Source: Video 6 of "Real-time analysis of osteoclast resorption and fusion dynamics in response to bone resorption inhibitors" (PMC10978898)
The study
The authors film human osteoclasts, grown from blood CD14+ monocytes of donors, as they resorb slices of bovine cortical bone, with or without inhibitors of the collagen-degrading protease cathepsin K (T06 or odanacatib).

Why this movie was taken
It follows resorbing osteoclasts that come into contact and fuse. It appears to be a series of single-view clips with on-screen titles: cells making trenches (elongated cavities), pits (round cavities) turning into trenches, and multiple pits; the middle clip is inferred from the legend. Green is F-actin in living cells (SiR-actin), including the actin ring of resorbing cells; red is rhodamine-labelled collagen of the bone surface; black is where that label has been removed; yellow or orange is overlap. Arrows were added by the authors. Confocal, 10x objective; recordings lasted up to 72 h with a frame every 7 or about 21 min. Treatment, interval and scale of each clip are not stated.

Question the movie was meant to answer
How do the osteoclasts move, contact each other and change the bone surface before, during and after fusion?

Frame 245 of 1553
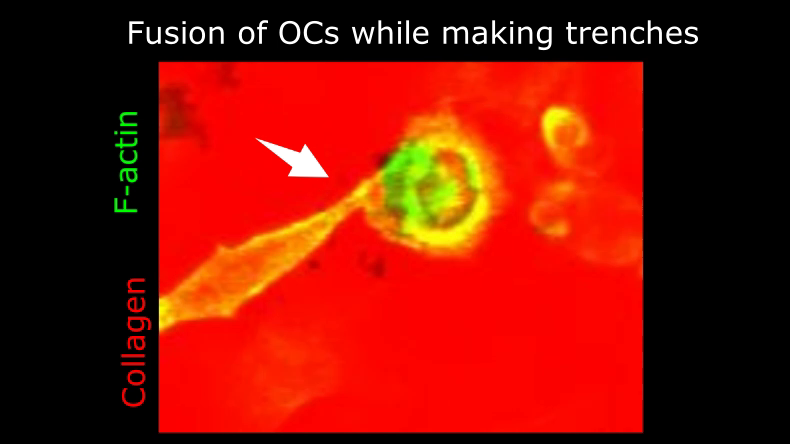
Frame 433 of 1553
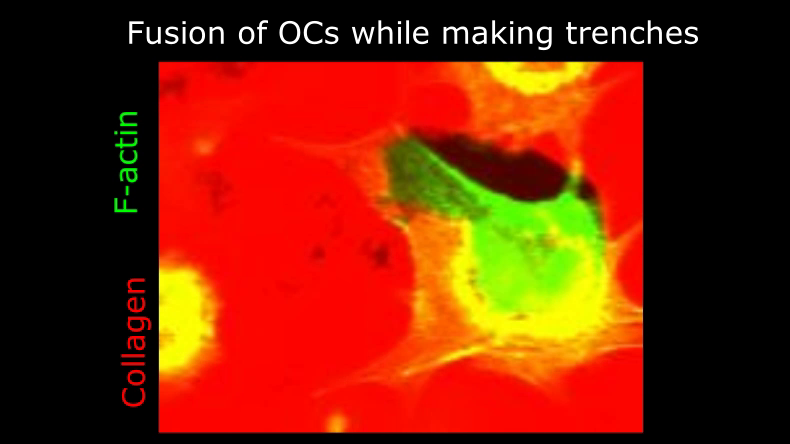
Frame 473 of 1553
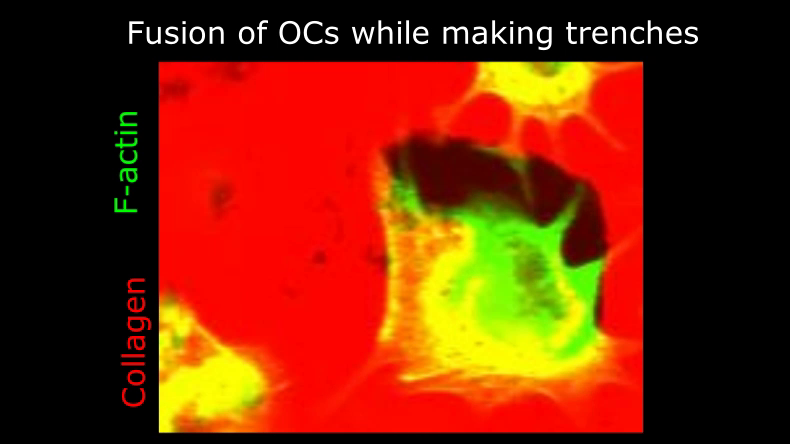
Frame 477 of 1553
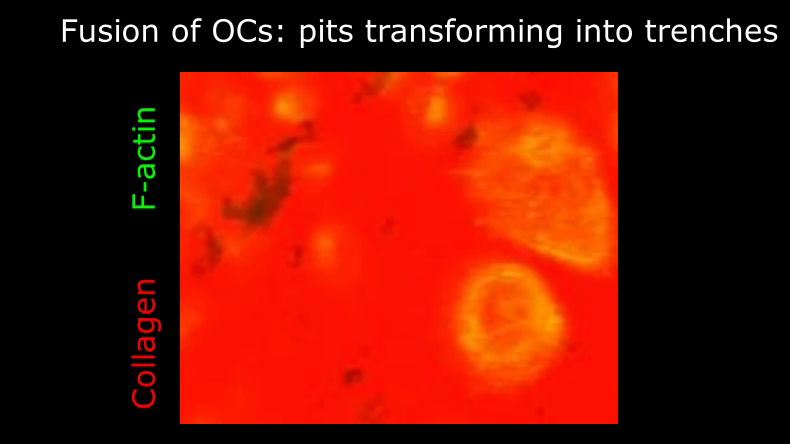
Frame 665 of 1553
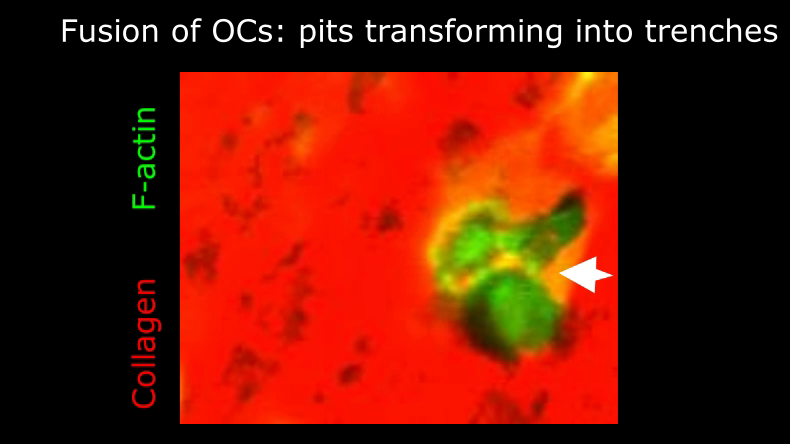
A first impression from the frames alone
Two resorbers polarise actin and collagen loss toward each other before they join. Seen: the spread cell condenses a small ring on the side facing its neighbour (480-523). In the compact cell, one of the two earliest label-poor patches lies on the facing side (523). By 565 that cell has a bright straight F-actin streak along the facing edge of its pit while a narrow gap still separates the cells; by 608 the gap is closed. Inference: the resorption apparatus itself may be biased toward a future partner, by a short-range cue such as released matrix products or a chemokine, or by unresolved thin contacts. Fusion is usually discussed as a membrane event separate from the position of the sealing zone. Chance alignment in one pair is the main alternative.

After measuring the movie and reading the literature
Touching bone-eating cells build actin at contact
In one pair of bone-resorbing cells, the lower cell's actin ring flattened and then brightened on the side touching its neighbour for about six hours, but not before the cells were close, and the neighbour removed collagen mainly on its far side, so there is no good sign that the cells aim resorption at a future fusion partner.

The test that the idea needs, angles in many fusing and non-fusing cells against random neighbours, cannot be run on these selected clips, and the smaller tests mostly went against it.

Two osteoclasts lie side by side on bone: a compact ring below, a spread cell with a smaller ring above. The first reader proposed that both aim actin and collagen removal at each other before joining. I measured this one pair.

What is seen is in one cell of the two. The lower ring's facing arc is no brighter than the rest at 496-544 (0.75-1.14), reaches 1.11-1.15 at 550-553 and 1.38-1.62 at 559-577, and is back to 1.03 by 604. It is also flattened, partly before it brightens. My first measure reached across the cleft into the other cell; the repeat gives a lower but clear peak, stable when the centre is moved. By the labels of Fig. 7A the band lasts about six hours. The upper cell was already bright and saturated, so a matching new band there is not shown.

The lower cell's early label loss lies in its facing half, but with one pit and similar dark blotches on bare bone chance is enough. The upper cell goes against the proposal: its actin is 50-60 degrees off the partner before contact, and its collagen loss lies about 130-150 degrees away. Actin ahead with cleared bone behind is normal trench geometry (Fig. 5). The gap also reopens after 608 and closes only by about 631.

Elsewhere the band does not demonstrably repeat before fusion: 0 of 4 other movies. The Video 5 pair that looked similar is saturated and its bright crescent precedes contact; another pair joins by thin extensions. Contact edges also brighten without fusion in the frames viewed: a clip 3 cell reaches 1.49-1.76 and then reverses to 0.49, and a Video 3 pair has a bright facing edge and then parts. One clip 3 cell digs away from its later partner.

The best account is therefore a local response to a touching neighbour. Its cause, the membrane contact itself, and any role in fusion are untested; a 10x objective and 20.2 um section cannot show them. Fusing osteoclasts are known to turn a podosome belt into a zipper-like actin structure at contact (PMC5550915), and broad contact is a common fusion route in human cells. The source paper pictures this line without comment. What is left as new is one example in a working sealing ring on bone.

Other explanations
(1) A cue that polarises resorption toward a future partner, about 5%. For: lower-cell label loss in the facing half; one facing value of 1.14 at 526. Against: in 1 of 2 cells of the pair loss points away; lower-cell actin is unbiased or reversed at 529-544; in clip 3 the 1 cell measured has loss 74-149 degrees from its later partner (rough, early angles unreliable). The needed test, angles in many fusing and non-fusing cells against random neighbour positions, cannot be run on selected clips. (2) Chance eccentricity plus pit-to-trench turning, about 15% as the whole account and likely for the pre-contact part. Against as the whole: the band's place and timing. (3) Optical or display artefact, about 5%. For: thick section, clipping; it did contaminate my first measure. Against: the band survives the inside-out measure and centre shifts and a darker cleft separates it from the other cell.

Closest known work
Nearest: PMC5550915 (opened, passages). The podosome belt, called the in vitro equivalent of the sealing zone, transforms into a zipper-like actin structure at the contact of two osteoclasts, most likely stimulated by contact. Same: actin along a broad contact before fusion. Differs: RAW264.7 cells; no resorption in the passages read. Left as new: one example on bone in which one arc of a working sealing ring flattens and brightens. PMC7554939 (opened, passages; review): zipper-like structure also in human blood-derived cells. PMC6221100 (opened, passages): human CD14+ cells, broad contact surface in 45% of fusions. PMC5482982 (opened, passages): rings and crescents in pits and trenches; no passage found on neighbours or fusion. PMC10978898: source.

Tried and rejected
Circle fit of a check (drifted). Fixed-window ratios of a check (reached into the other cell; replaced by). Cleft profiles before about 547 (wrong minima). Video 5 pair as a repeat (saturated, crescent present before contact), withdrawn. Claim of a mirrored new band in the upper cell, withdrawn. Clip 3 loss angles: small early areas, and later segmentation may include the authors' arrow. Not run: angular statistics over many pairs; membrane contact.

